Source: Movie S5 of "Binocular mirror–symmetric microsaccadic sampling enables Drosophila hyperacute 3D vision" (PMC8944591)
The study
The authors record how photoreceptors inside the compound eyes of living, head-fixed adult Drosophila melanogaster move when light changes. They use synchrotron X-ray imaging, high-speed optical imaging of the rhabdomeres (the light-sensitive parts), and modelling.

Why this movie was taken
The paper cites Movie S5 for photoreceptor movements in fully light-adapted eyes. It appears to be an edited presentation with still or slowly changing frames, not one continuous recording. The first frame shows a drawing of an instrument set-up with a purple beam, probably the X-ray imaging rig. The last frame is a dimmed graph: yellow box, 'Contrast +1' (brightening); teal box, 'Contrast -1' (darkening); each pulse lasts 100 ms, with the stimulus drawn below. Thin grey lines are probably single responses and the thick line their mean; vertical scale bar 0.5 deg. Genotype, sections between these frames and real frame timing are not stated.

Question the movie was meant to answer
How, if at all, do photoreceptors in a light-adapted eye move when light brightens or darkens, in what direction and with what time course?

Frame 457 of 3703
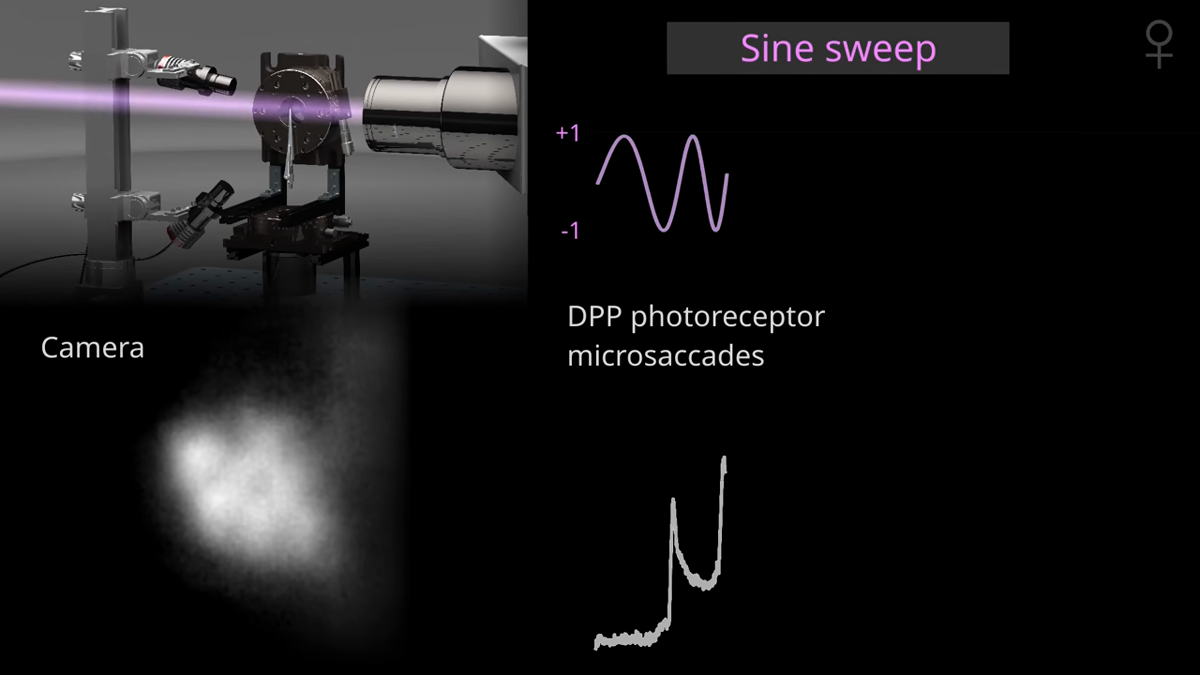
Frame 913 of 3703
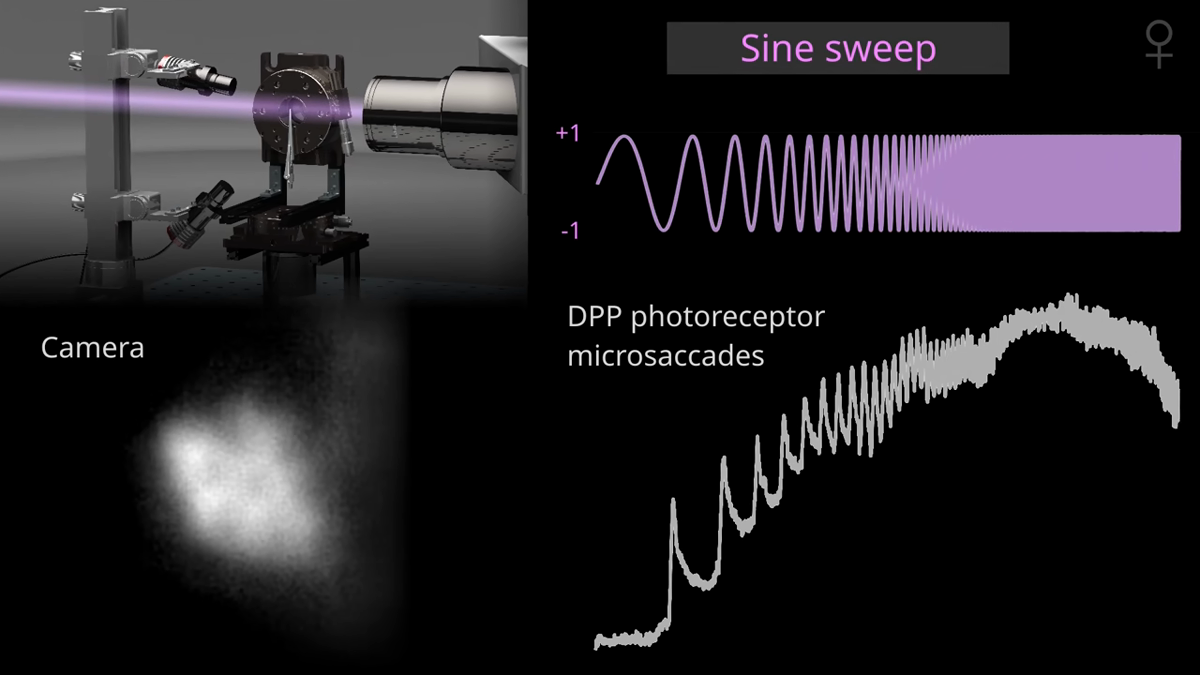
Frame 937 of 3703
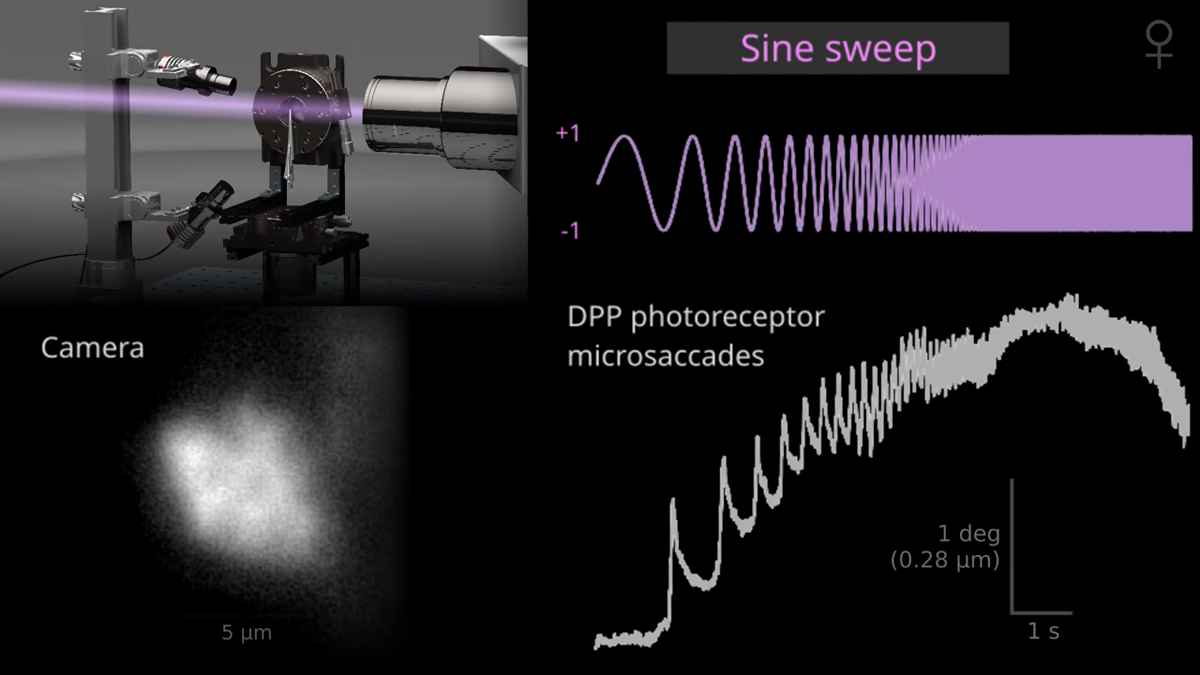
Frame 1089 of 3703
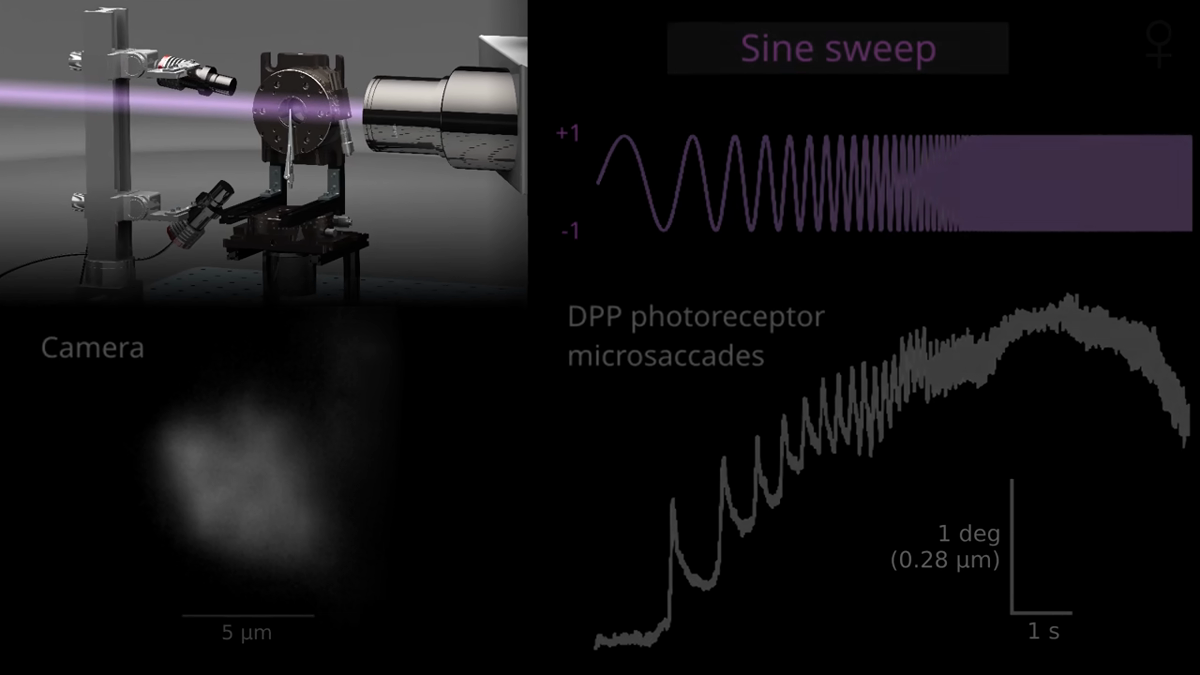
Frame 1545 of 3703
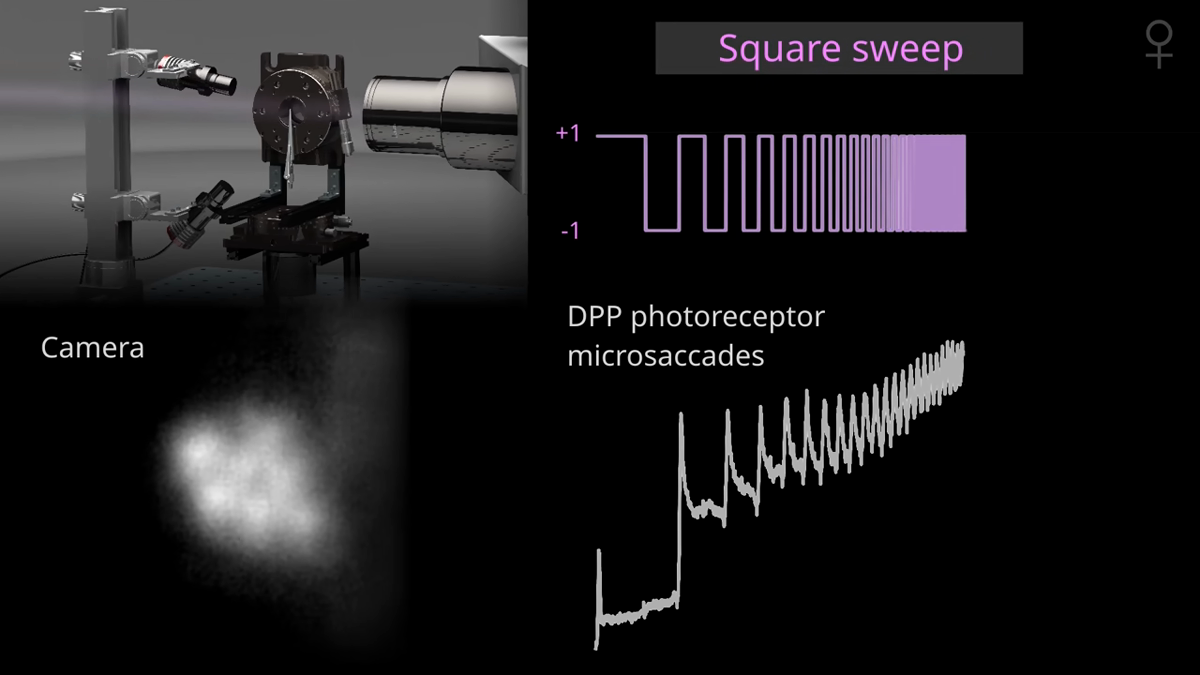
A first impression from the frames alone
The slow shift reverses at nearly the same moment in both sweeps, despite different waveforms. In both sweeps the mean position climbs, peaks roughly 7.5 s after the start and falls for the last 2 s while flicker continues. The square sweep turns with a sharp corner; the sine sweep pauses, rises again, then rounds over. The peaks differ (about 2.5 and 3.7 degrees), but the timing hardly does. Random head drift would not be expected to repeat this. I infer either a timed process (adaptation or a muscle response triggered at stimulus onset) or a frequency limit at which phototransduction stops following flicker and the sustained drive drops. Time and frequency are confounded because both sweeps accelerate alike. The constant-rate step test reverses only slightly, after about 6 s, which favours frequency but does not exclude time.

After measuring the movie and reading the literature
Slow eye-cell creep turns back near flicker limit
In light-adapted fly eyes, light-sensing cells creep slowly one way under ever faster flicker and slip back after about 7.5 seconds, when the flicker is near 30 per second, about the fastest they can follow; the paper already reports and plots this, and whether time or flicker rate causes it remains untested.

What is not tested comes first. No recording here separates elapsed time from flicker rate, so the cause of the turn is inferred. The turn itself is real and is already in the paper.

The movie shows photoreceptors of a bright-adapted fly shifting as a UV point source flickers faster and faster. In 2 of 2 sweeps, apparently from one fly, the slow part of the shift turns back: at 7.60 s and 2.4 deg for sine flicker, 7.42 s and 3.05 deg for square flicker, then falls 0.8 and 1.2 deg. Tracking the pseudopupil picture directly gives the same movement (r about -0.98, up being negative), turning at 7.15 and 7.28 s. The tops are broad, so agreement is to a few tenths of a second. Gross head drift is unlikely but not excluded: outer haze moves at most 2 px, while haze nearer the pseudopupil gave unstable fits.

The visible cycles fit a logarithmic sweep, which places the turn at 25-33 Hz. The supplement says movements follow flicker up to 27-32 Hz, ride on an '~8-second-long photomechanical contraction creep-up', and that the creep wanes when responses become too small to measure. Fig. S23 plots it for five flies; in the legible traces, about 4 of 5 and 3 of 5, the turn comes at similar times.

I favour the frequency limit at about 55%: dark gaps let microvilli recover, each brightening adds slowly relaxing contraction, and beyond the limit the drive fades. A leaky model fits both sweeps, and the movie fly's constant-rate steps hold 92% of peak against 81% and 72%. Several results go against it. The model predicts no fall in steps, fits their start badly, and late on beats a time template only slightly; that template carries over well from sine to square. In Fig. S23C, 2 of 5 flies decline clearly at constant rate, so some timed adaptation is real.

Muscle movement is less likely: unstimulated drifts in Fig. S34 run mostly over minutes and differ between flies. No sweep with muscles silenced, and no calibration of mean light output, was found.

One detail not in the passages read is that the creep runs 25-29 deg off the fast-jump axis in both sweeps, with a sideways part that does not reverse; in the step recording the offset is only 14 deg. Ordinary drift in one fly would explain it. Reversed, slowed and fixed-frequency sweeps would settle the cause. The finding is sound, but published.

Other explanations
1. Timed adaptation or relaxation from onset, about 30% as main cause. FOR: both sweeps reverse together; sine template fits square (0.17 deg); 2 of 5 step flies decline clearly without any change of rate. AGAINST: the movie fly and the five-fly step mean fall little; the sweep fall accelerates.

2. Eye-muscle or whole-retina movement, about 10%. FOR: creep axis is 25-29 deg off the fast axis and its sideways part does not reverse; the head-drift check is imperfect. AGAINST: Fig. S34 (opened) shows unstimulated drifts mostly over minutes and varying between flies, whereas this shift of about 0.6-0.8 um takes 7 s and turns at similar times in the legible flies; authors discarded recordings with muscle activity. No mutant or muscle-silenced sweep exists.

3. Light source whose mean output changes with frequency, about 5%. A corner common to all flies would follow. No calibration of mean output found in the passages read; untested.

4. Tracking ratchet (slow returns under-counted in summed shifts): excluded as the cause in the movie recordings, because direct image position agrees.

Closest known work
Nearest: PMC8944591 (source; opened text, SI II.6, Figs 3, S23, S24, S34, S35). Same finding and same frequency link. What is left as new: only the one-fly difference in axis, and the statement that time and frequency are not separated.
PMC8894348 (opened at passages): same imaging, repeated flashes, muscle drifts 10-100 times slower than microsaccades; no sweep reversal found.
PMC5584993 (opened at passages): bursty stimuli, voltage adapting within about 2 s, muscle drift; no creep reversal found.
PMC10103069 (opened at passages): retinal muscles; no full-field flicker sweep found.
PMC13144400 (opened at passages): housefly photomechanics; no creep reversal found.
PMC3420010 (not opened, search abstract only): stochastic microvillar sampling, background for the mechanism.

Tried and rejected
Plot-only or tracking-ratchet artefact: rejected for the movie recordings. Gross head or stage drift: made unlikely, not excluded; outer haze moves at most 2 px, inner haze fits are unstable, and the injected 15 px shift, which was recovered, also moved any display fade, so it is not a full positive control. Linear sweep: rejected. Steps as held-out test of frequency against time: inconclusive. Movies S3 and S4: no sweep. Scale bars differ (137, 95, 84 px per degree), so raw heights must not be compared.

